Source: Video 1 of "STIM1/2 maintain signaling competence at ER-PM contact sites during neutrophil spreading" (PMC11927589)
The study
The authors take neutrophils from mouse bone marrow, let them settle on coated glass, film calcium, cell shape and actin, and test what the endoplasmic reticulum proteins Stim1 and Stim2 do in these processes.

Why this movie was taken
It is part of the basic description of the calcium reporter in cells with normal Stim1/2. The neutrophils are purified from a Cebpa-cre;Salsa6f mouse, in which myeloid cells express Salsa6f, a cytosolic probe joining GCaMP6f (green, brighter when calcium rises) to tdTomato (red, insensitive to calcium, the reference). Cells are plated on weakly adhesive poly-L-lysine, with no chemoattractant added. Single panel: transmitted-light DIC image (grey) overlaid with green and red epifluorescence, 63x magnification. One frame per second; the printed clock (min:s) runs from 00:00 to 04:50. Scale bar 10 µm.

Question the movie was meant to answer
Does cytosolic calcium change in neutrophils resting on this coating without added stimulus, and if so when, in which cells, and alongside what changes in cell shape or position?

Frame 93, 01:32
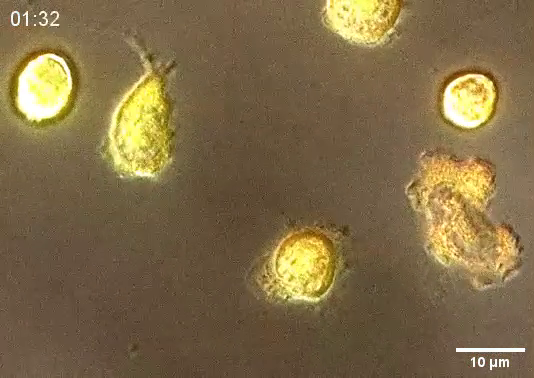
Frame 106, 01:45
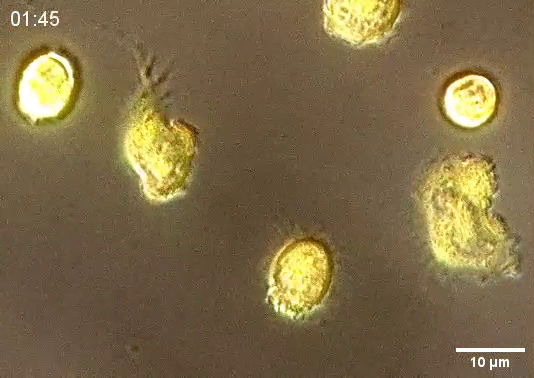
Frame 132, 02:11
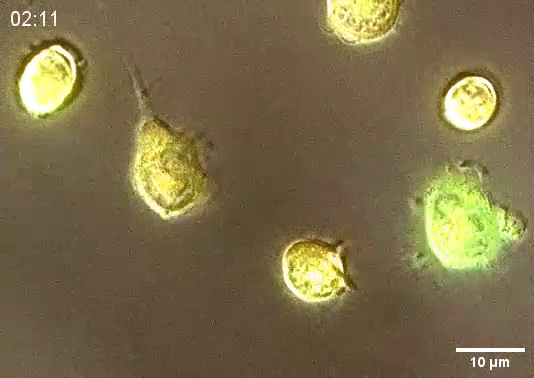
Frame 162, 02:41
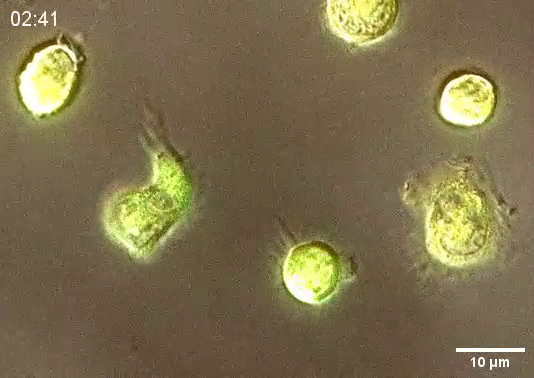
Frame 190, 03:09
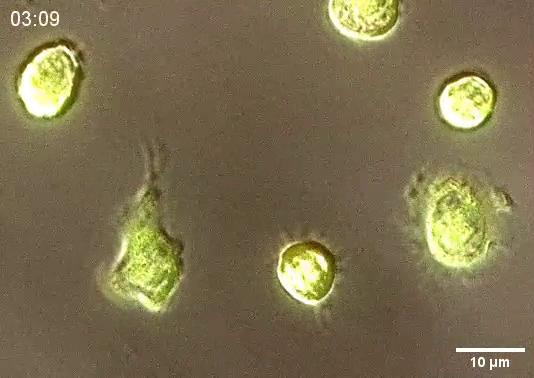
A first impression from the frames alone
A new protrusion or slight flattening is repeatedly followed by a calcium flood within roughly 3-10 s. Seen in frames: the elongated cell's lobe appears at about 01:34-01:38 before a flood at 01:39, at about 02:30 before 02:33, at about 03:10-03:17 before 03:18, and at about 04:04-04:11 before 04:14. The left central cell puts out a protrusion at about 02:38 before its 02:41 rise, flattens slightly at about 03:26 before 03:30, and ruffles by 04:26 before 04:29. The earlier notes treated each case singly and concluded that there is no fixed order. Taken together they suggest the reverse of the usual reading: shape change or new substrate contact might trigger calcium, through membrane tension, mechanosensitive channels or adhesion-coupled IP3 production (inference). The elongated cell spikes so often that some flood will follow almost any event. The less active left central cell (about 13 rises) is therefore the more informative one. Counter-examples exist, such as 01:19-01:27.

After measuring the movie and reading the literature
Lobes before calcium floods: no clear trigger
In one movie of resting mouse neutrophils, 23 of 41 newly starting protrusions were followed by a whole-cell calcium flash within 10 s, about the 25 that chance predicts in cells that flash and reshape so often, although a weak bias in one of the three active cells remains possible.

Two tests the question needs are missing: a shuffle matched for cell state, and any imposed deformation. One pooled window also went against my reading. What follows covers three active cells in one movie.

The first reader noticed that lobes, ruffles or flattening in two neutrophils are followed seconds later by a whole-cell calcium flood, and suggested that shape triggers calcium.

Most individual sequences are there. In the elongated cell, lobes precede the floods at frames 100, 154, 199 and 255. In the left central cell a small tuft precedes 162 and a ruffle precedes 270. The 'flattening' before 211 is part of a forty-second spreading phase, and smaller rises at 192 and 195 blur the case at 199.

The regularity is not established. The three cells gave 38, 12 and 25 spikes, so a random second is followed by one within ten seconds with probability 0.76, 0.37 and 0.70. Of 41 protrusion onsets picked without calcium values, 23 were followed by a spike in ten seconds, against about 25 by chance, and 25 were preceded by one. The power of this test was not measured. The left cell holds counter-examples: lobes at 127-142 and ruffles at 226-254 with no flood, and a flood at 111 as a protrusion withdraws.

Evidence the other way: newly covered area before spikes is raised in the left cell (p about 0.04; net area p=0.022); eight of its twelve spikes, and 37 of 66 overall, follow above-median advance, as do six of the seven hand-picked cases. Counting from the peak of advance leans the same way in two cells, not significantly. A pooled ten-to-three-second window reaches p=0.005, carried by the left cell. Several windows were tried without correction. In Video 3, ten spiking wild-type cells gave pre-spike growth that appeared or vanished (p=0.005 to 0.93) with threshold, spike isolation and leak correction. The outline also falsely swells during floods in Video 1.

Cause and mechanism are untested. The paper, in the parts read, treats calcium as driving spreading and does not time protrusions against spikes. PLC inhibition lowers the active fraction; Orai block and gadolinium do not significantly, with few recordings. Published work places an adhesion-linked calcium rise just before spreading and shows integrin tension evoking calcium.

My reading, about 70% likely: two frequent processes coincide by chance or through a shared active state. A weak bias in the less active cell stays open.

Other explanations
1. Weak real coupling: edge advance or new contact raises spike probability (integrin/PLC/IP3 or mechanosensitive influx). For: L (8 of 12 spikes above median; p 0.02-0.05), pooled -10..-3 s p=0.005, some Video 3 settings (p=0.001-0.006 at threshold 20 or after green subtraction). Against: onset test at null (23 of 41), silent protrusive episodes, Video 3 isolated spikes p=0.06-0.93 and p=0.69-0.77 under opposite settings. Mechanism untested. About 20%.

2. Calcium leads shape (usual order). For: literature (PMC6471475); Video 3 edge gain 3-7 s after onset 1.156 vs 0.99, p<0.002; net area in E 3-7 s after, p=0.064; L's ruffles at 226-254 follow the rise at 224. Against: the Video 3 effect depends on threshold/leak (post-area p=0.001 to 0.48); Video 1 post-spike gain at null (p=0.28, 0.55, 0.21) and R's net area falls. About 8%.

3. Display artefact: real for area in spike frames, but cannot create lobes visible before the flash. About 2%.

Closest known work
Nearest opened: PMC6471475 (passages), Roberts & Hallett review. A global Ca2+ rise comes immediately before neutrophil spreading, probably from beta2-integrin immobilisation, and causes spreading via calpain. Same: adhesion, then calcium, timed against shape. Differs: calcium first, shape second; initial spreading, not repeated lobes.
- PMC9497066 (passages opened). Tension of tens of pN on LFA-1 bonds triggers Orai1-linked Ca2+ flux and shape change. Same: mechanical contact can trigger Ca2+. Differs: imposed shear and specific ligands.
- PMC11927589 (opened): source paper.
- Abstracts only: PMC6481737 (stiffness and neutrophil calcium spikes); PMC12354650 (PLCgamma2 and spontaneous Ca2+ oscillation in HL60); PMC12466219 (neutrophil mechanosensing review).
What would be left as new is only the possible weak bias of spikes toward 3-10 s after edge advance, which is not established here.

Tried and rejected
- First outlines from the blue/DIC layer swelled during floods. Subtracting scaled green helped only partly, so raised-calcium frames were dropped or interpolated.
- Net area was rejected as main measure because of that leak; this also sets aside L's favourable net-area result (p=0.022) and R's shrinkage after spikes (-2.5 vs -0.67 um2/s).
- Video 3 first pass: pre-spike net area p=0.012 (-5..-1 s) and 0.066 (-10..-1 s); gain p=0.11 and 0.088. Three thresholds and +/-5% green correction gave pre-area p from 0.005 to 0.93 and pre-gain p from 0.001 to 0.46: not robust. One cell reached +7%.
- Videos 2 and 5 untestable.
- State-matched shuffling, and power of the onset test, were not done before calls ran out.

